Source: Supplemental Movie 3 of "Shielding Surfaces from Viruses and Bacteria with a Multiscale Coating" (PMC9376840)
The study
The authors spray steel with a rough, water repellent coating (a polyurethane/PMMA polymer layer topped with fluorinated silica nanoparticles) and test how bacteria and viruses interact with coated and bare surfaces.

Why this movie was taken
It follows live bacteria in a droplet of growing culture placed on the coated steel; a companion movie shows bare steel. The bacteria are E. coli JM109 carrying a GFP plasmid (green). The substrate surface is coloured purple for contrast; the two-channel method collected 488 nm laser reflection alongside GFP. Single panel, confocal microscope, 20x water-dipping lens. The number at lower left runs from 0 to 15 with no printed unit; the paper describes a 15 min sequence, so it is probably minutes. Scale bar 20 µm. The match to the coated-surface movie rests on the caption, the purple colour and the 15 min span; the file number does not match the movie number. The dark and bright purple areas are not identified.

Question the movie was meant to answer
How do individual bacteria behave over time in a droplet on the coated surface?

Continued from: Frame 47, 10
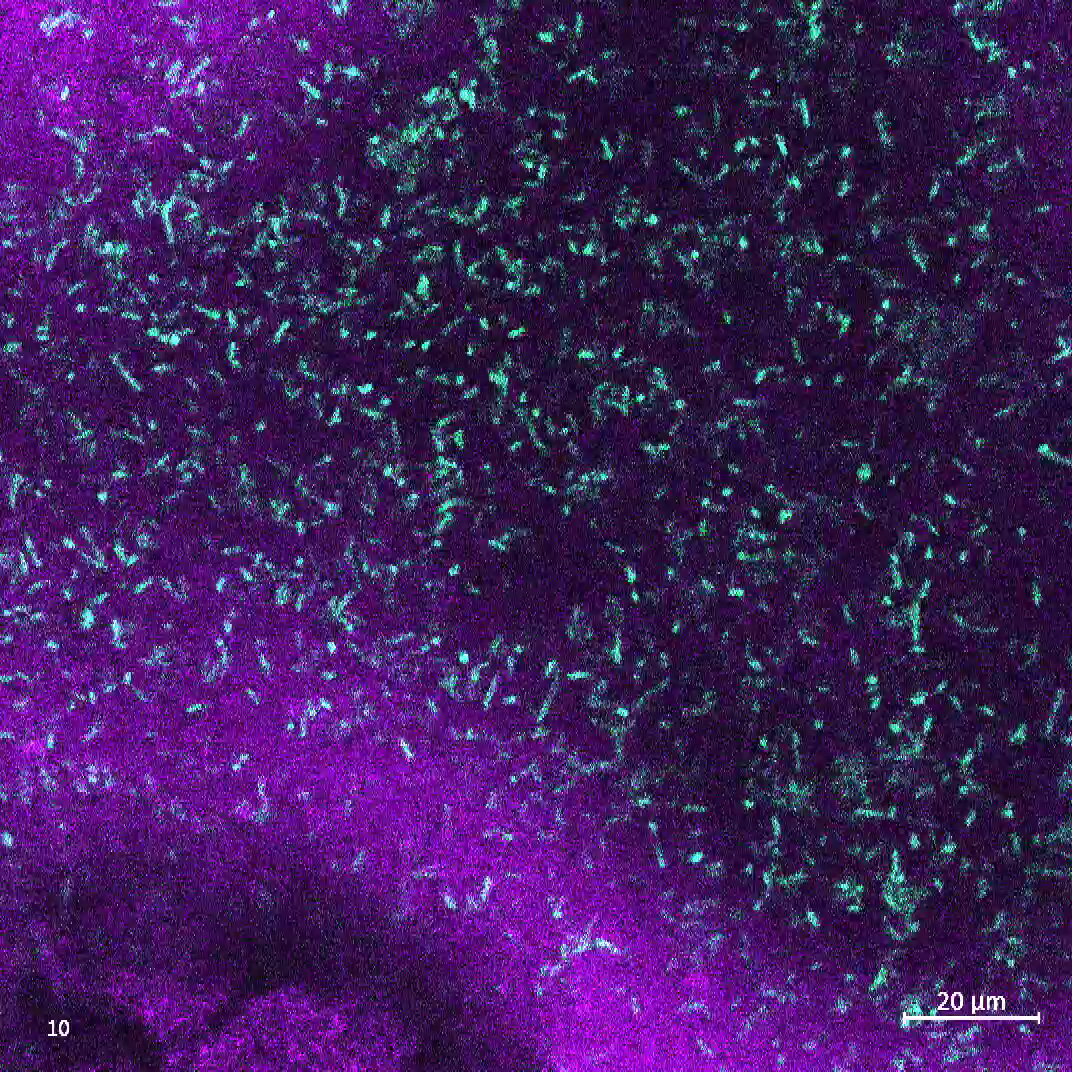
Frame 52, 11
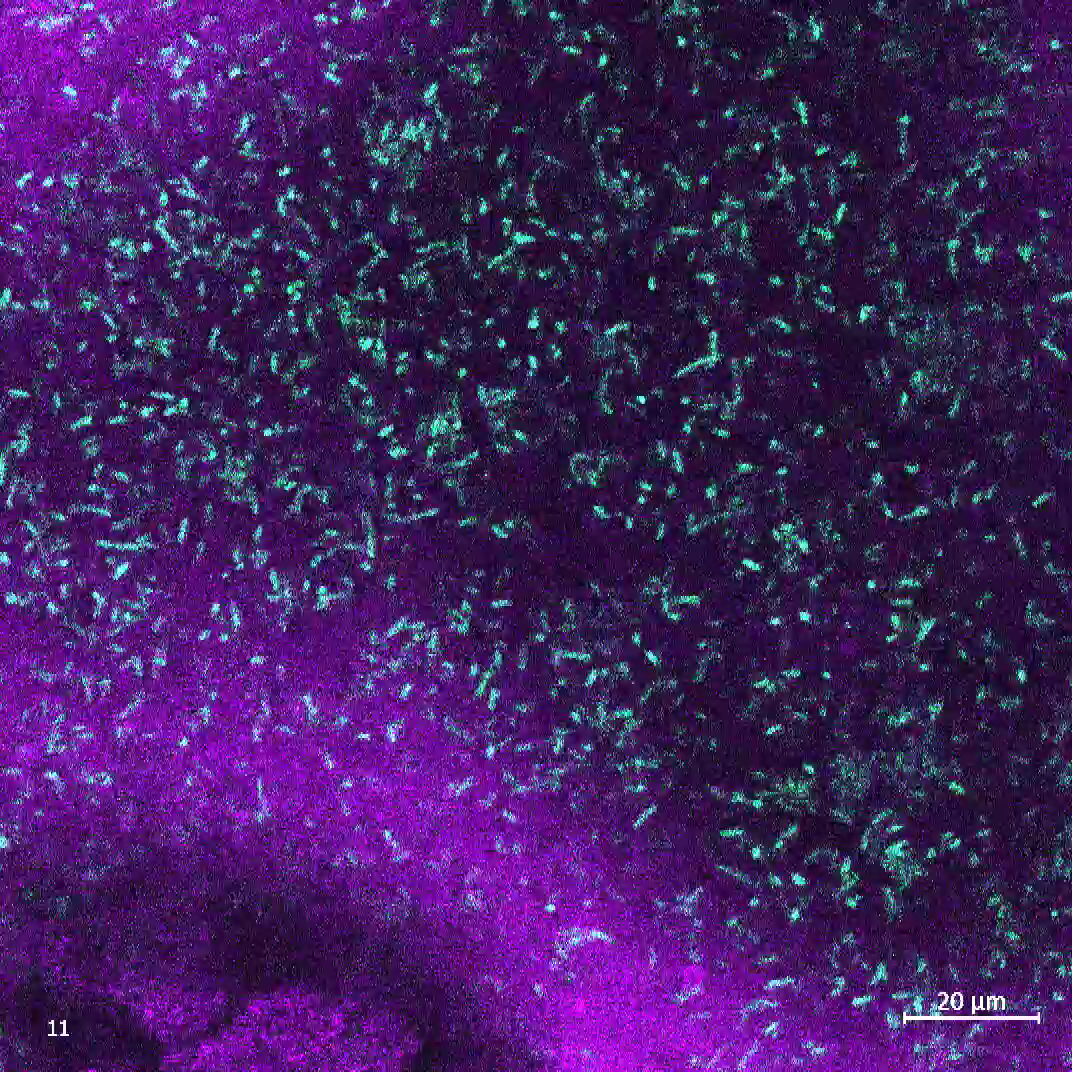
The retained minority persists while most bacteria keep exchanging. The rod on the reflecting band beside the textured corner keeps its place within a micrometre and much the same tilt, so its hold looks firm. A fainter cell nearer the textured corner stays within about 1 µm but points in different directions, which would fit pivoting about one attached point. The far bright-corner cell also stays put but appears to tilt, which would fit a loose or single-point hold.

Farther along the band, a separate arched object has nearly the same place as at clock 10, but it wandered about 3 µm away and back in between. It spans about 8 µm, long for one ordinary E. coli, so it may be joined daughter cells, an elongated cell or neighbours held together, and it is not firmly fixed.

The clump near the band's far end backs about 5 µm away from it, suggesting it is still mobile rather than settled. The patch beside the band barely moves, and the diffuse patch shifts only about 3 µm.

In the central population, most sharp rods are again unmatchable and there is no colony. GFP-covered area rises by about a tenth over the interval, so the plane gains cells without widespread attachment.

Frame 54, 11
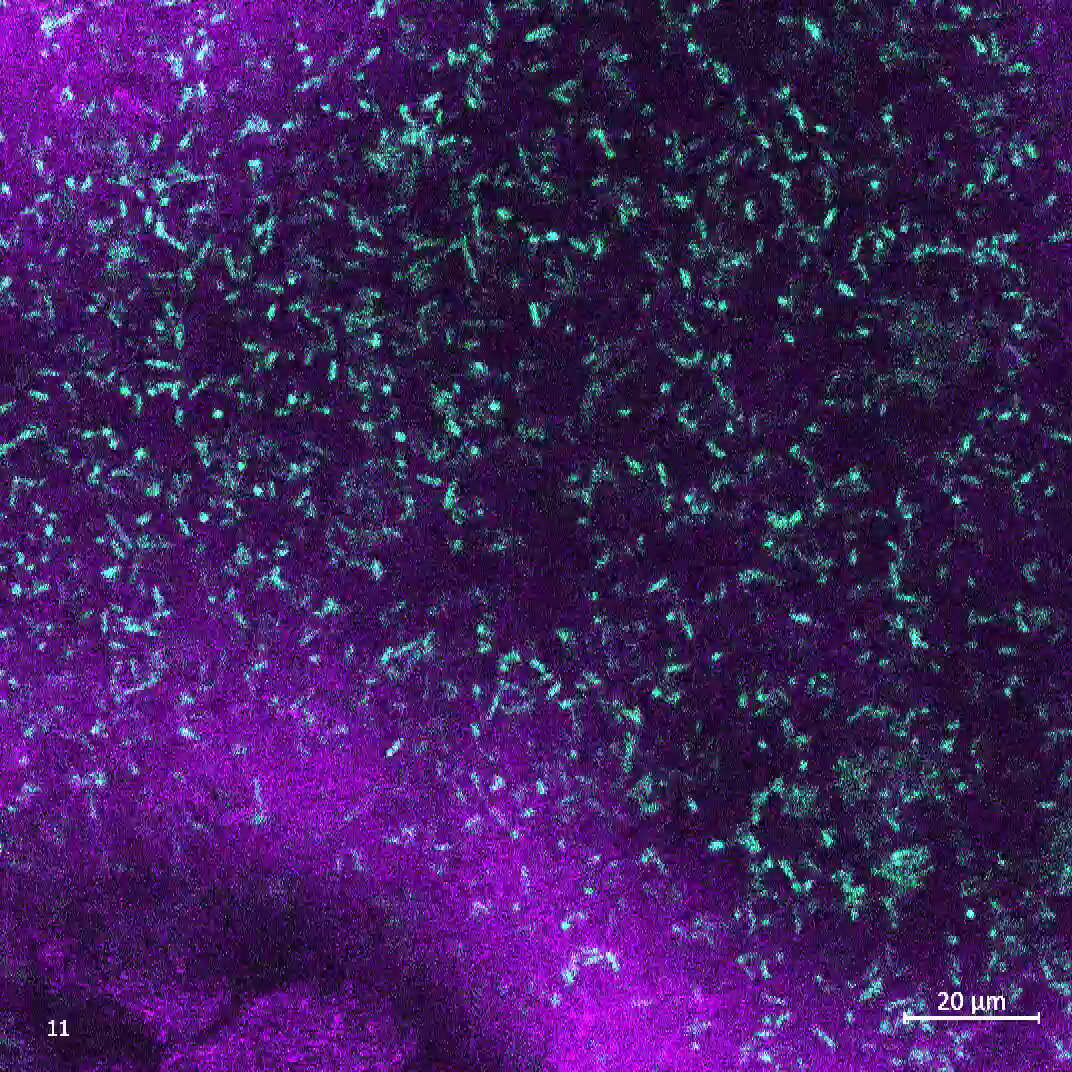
The bacteria renew themselves in this plane quickly: most sharp rods can't be matched even though the clock stays at 11, so the exchange takes less than one clock unit. The recognisable clumps shift only about 3 µm or less over the same interval, so fast bulk flow is unlikely to be doing the mixing here. Diffusion is probably enough, perhaps with swimming.

The held minority survives. The rod on the reflecting band beside the textured corner keeps its place and orientation, and the far bright-corner cell stays put. The arched object farther along the band is different: it has slid about 3.5 µm, and the suspended signal around it is shifting by about 3 µm in the same direction over these images. It is therefore probably adrift in slow liquid near the coating rather than slipping on a contact, and its lasting arch suggests joined cells travelling together.

No colony forms and density is level over this interval.

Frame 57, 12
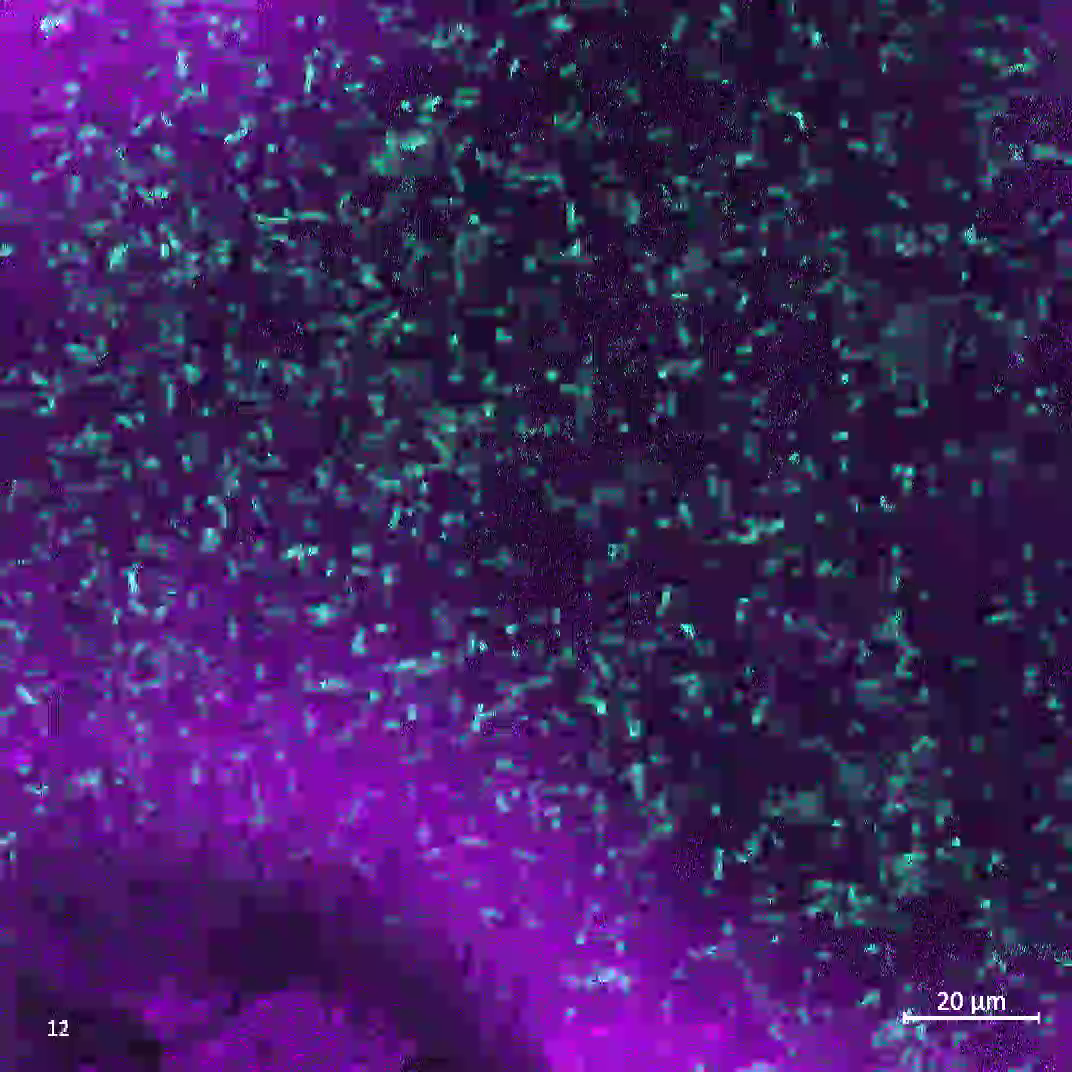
The population still shows no move toward widespread attachment: most sharp rods across the central field are rearranged, while a small held minority stays put. The far bright-corner cell and the rod on the band beside the textured corner keep their positions. The arched object farther along the reflecting band has moved on by about 3 µm in the same direction as before, which again fits slow drift with the liquid. Its outline is coarser here, so I can't tell whether the cells within it flexed or shifted.

The patch beside the band, the diffuse patch and the clump near the band's far end each move only about 1-2 µm, again arguing against strong local flow. An elongated group near the band's central-field side also seems to persist, perhaps joined or loosely associated cells, but it needs another interval to confirm. Heavy compression here can smear cells and carry old signal forward, so persistence and density are less certain than before. No colony is evident.

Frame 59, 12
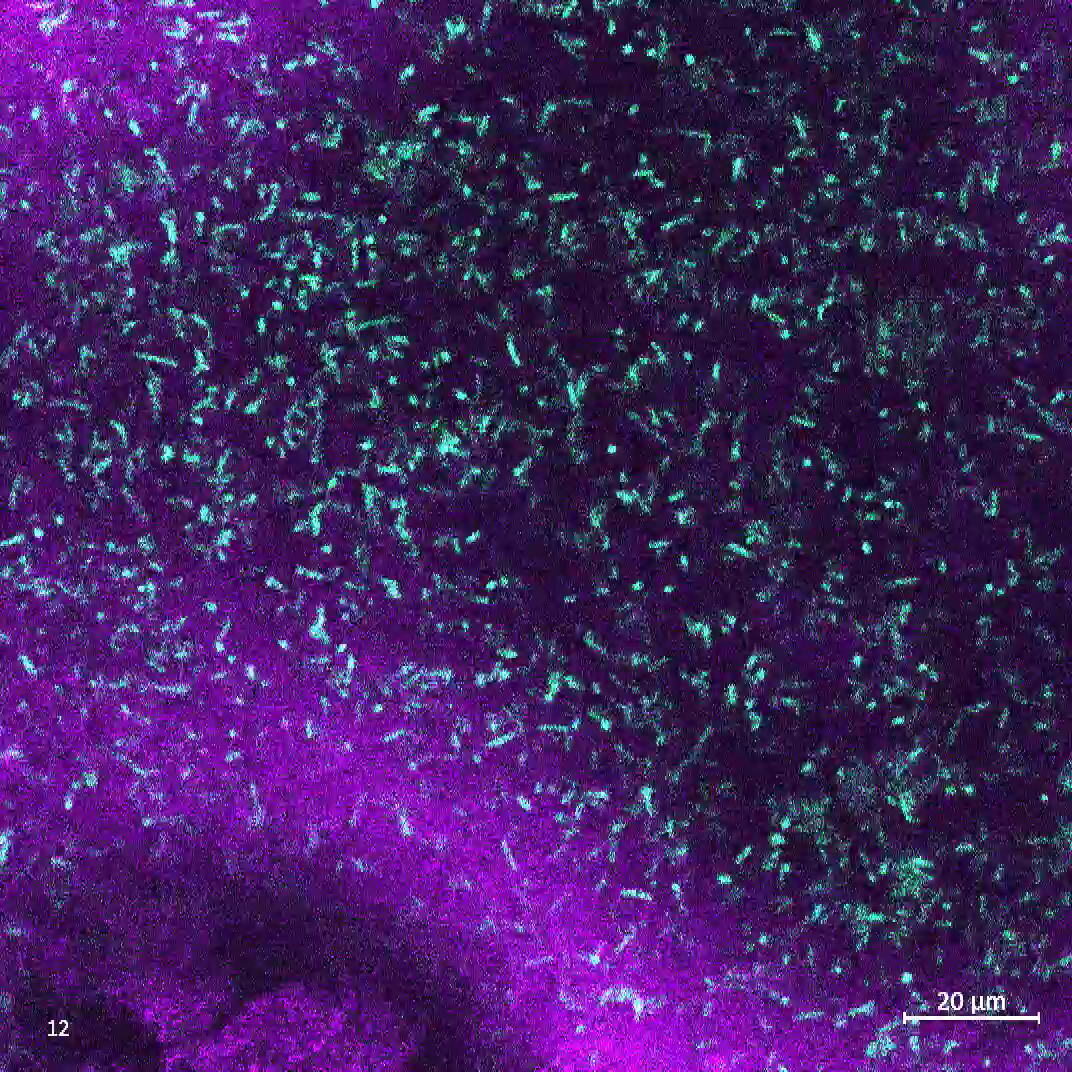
The few retained cells are still held while the suspended majority remains in exchange, so contact with the coating still isn't growing into general attachment. The far bright-corner cell and the rod on the band beside the textured corner remain in place. The arched object farther along the band does not: it is sharp again but has moved on by about 5 µm, so it is being carried rather than held. It keeps a compact, curved form as it goes, which fits cells that are joined or stuck to one another, though GFP can't show what joins them.

The recognisable clumps move no more than about 2-3 µm, so any flow is slow and differs from place to place. The elongated group beside the band is only weakly supported: signal remains there, but its shape has changed enough that different cells could be involved.

Across the central field most rods can't be matched. Sharpness alone makes this image look more crowded than the last, but compared with the similarly sharp view at clock 11, GFP covers about a tenth more area, so the plane really is gaining cells. No colony is evident.

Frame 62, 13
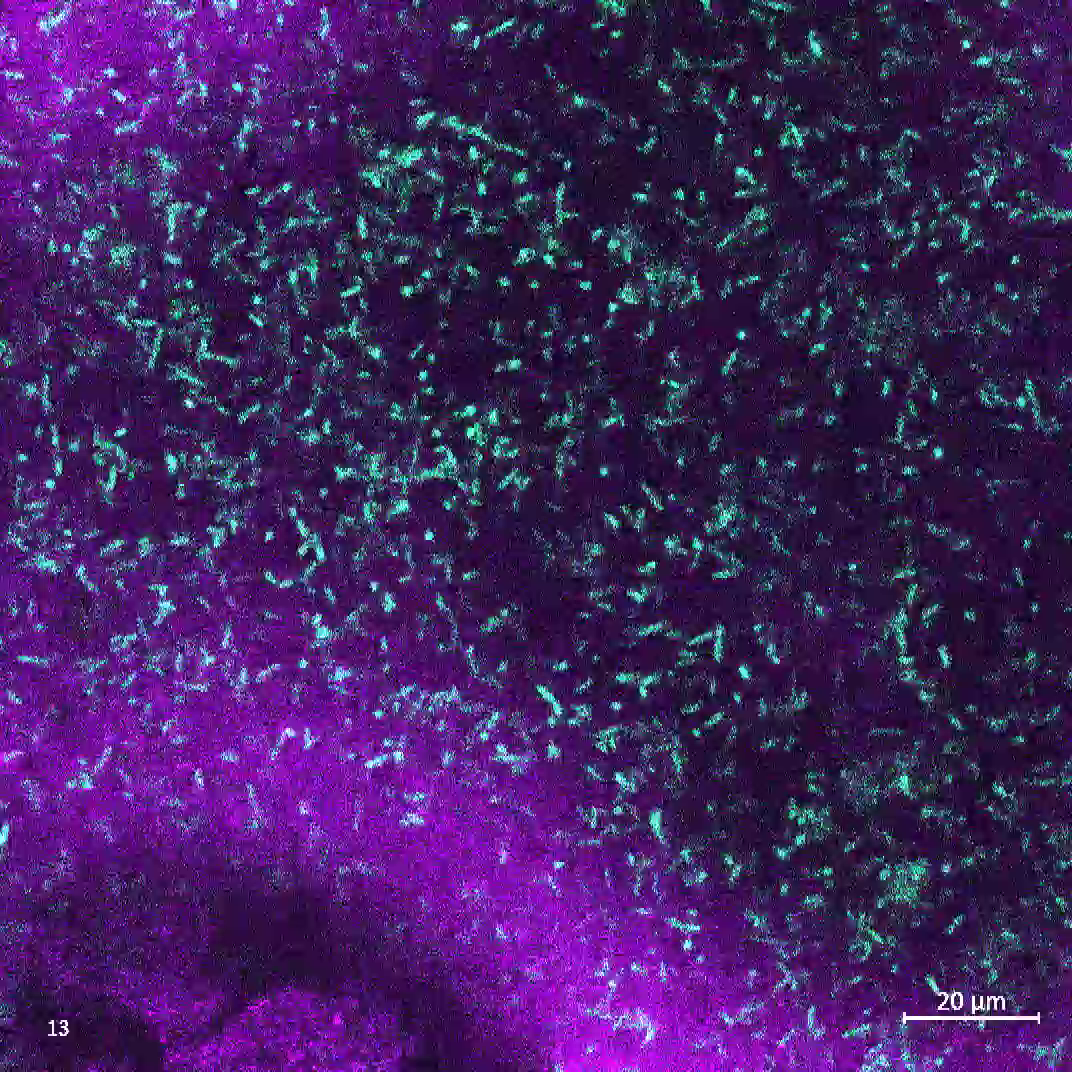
The bacteria continue to exchange through this plane while only a few remain held, so one more clock unit of contact with the coating hasn't produced general attachment. Most sharp rods in the central population can't be matched, whereas the rod on the band beside the textured corner keeps its place and orientation. The arched object farther along the band has changed outline and moved perhaps 2 µm more; it has now travelled about 12 µm since clock 11, so it is drifting near the coating rather than attached to it.

The patch beside the band and the diffuse patch move no more than about 1-2 µm, so strong flow near them remains unlikely. Signal from the elongated group beside the band persists about 3 µm away, much like the slow drift of the cells around it, which modestly strengthens the case for joined or loosely associated cells in suspension.

Several winding or chain-like shapes, some over 10 µm long, appear among the suspended cells. They could be temporary alignments, elongated cells or movement during scanning; one frame doesn't show aggregation. No colony is evident, but GFP now covers almost twice the area it did at clock 0.

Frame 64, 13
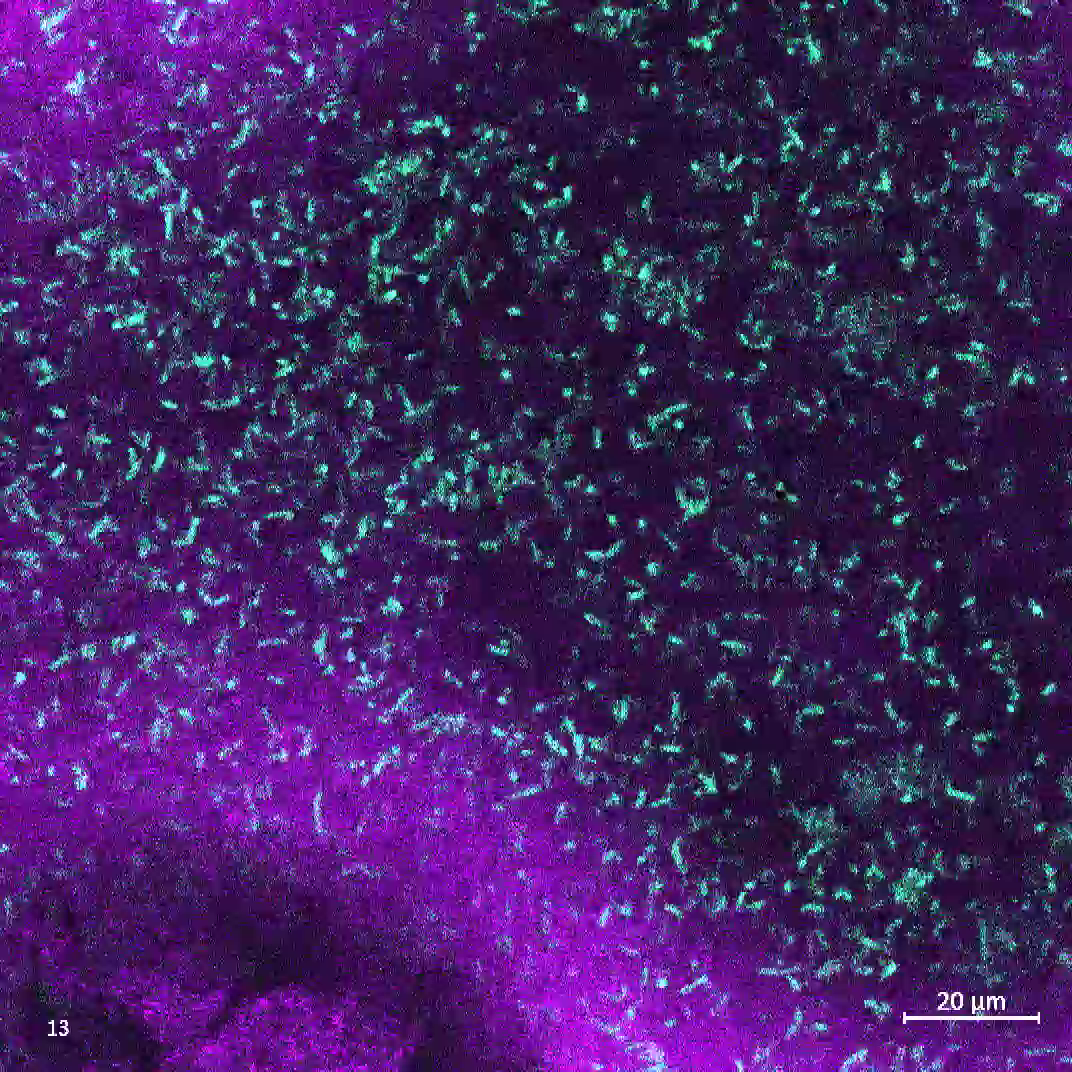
The bacteria's longest chain-like arrangements break up within less than one clock unit, so they were probably chance alignments or cells moving during the scan rather than filaments or growing aggregates. The straight chain in the central population is now separate spots and rods. The branching crowd has lost its links, though a loose group stays nearby. One winding shape deeper in the suspension still has signal at its site but is shorter, so a few joined cells there remain possible.

Most sharp rods again have no match. The diffuse clumps shift by only about 1-2 µm, while the cells beside the band and in the central population share a drift of about 3-4 µm, so slow flow adds to the mixing in places. It can't account for rods losing their neighbours and orientations, which favours individual diffusion or swimming. The elongated group beside the band is about 4 µm from its last place, about what that drift would do to loosely associated cells. The rod on the band beside the textured corner remains. The arched object has gone about 5 µm further and is nearing the field's edge. No colony is evident, while the area covered by GFP has reached about twice that at clock 0.

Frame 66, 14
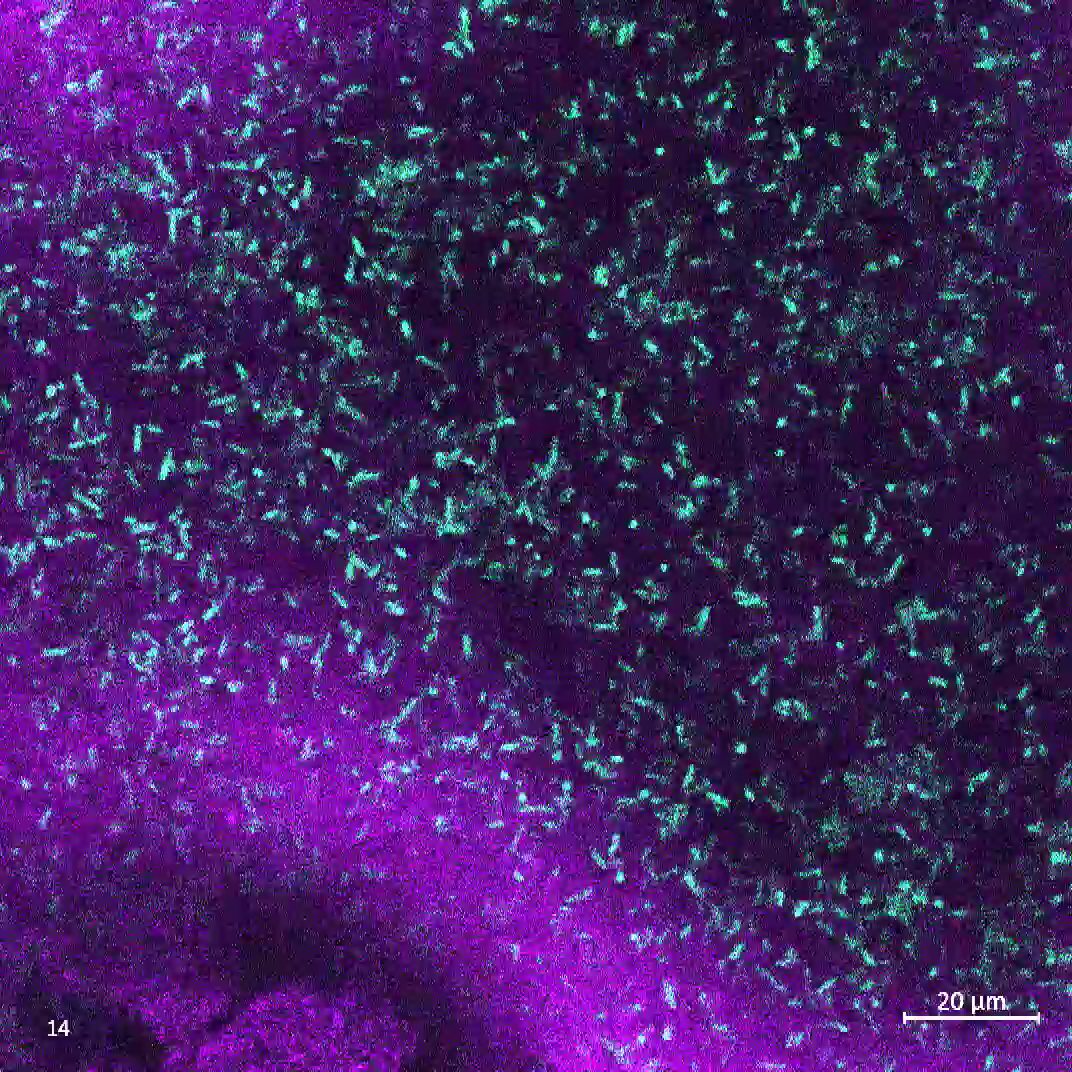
The suspended bacteria are still exchanging, while the longest-held cell stays where it was. The rod on the reflecting band beside the textured corner keeps its place within about 1 µm and its tilt, and the far bright-corner cell remains. A brighter upright rod that was distinct close by has no clear match, so it was probably passing or weakly held. The arched object can no longer be told apart among cells crowding the field's edge, which is where its drift was taking it. The reflected pattern of the coating keeps its position, so these losses need not mean a sideways shift of the view.

In the central population most sharp rods can't be matched. New crossed and branching shapes have formed, probably chance alignments like the earlier chains. A loose cluster there keeps its site within about 3 µm while its cells rearrange, so cells may be gathering loosely or passing through rather than bonding firmly.

The patch beside the band and the diffuse patch move only about 1-2 µm, giving no sign of strong local flow. The elongated group probably persists about 4 µm away, still mobile. No colony is evident, and GFP-covered area holds at about twice its starting value.

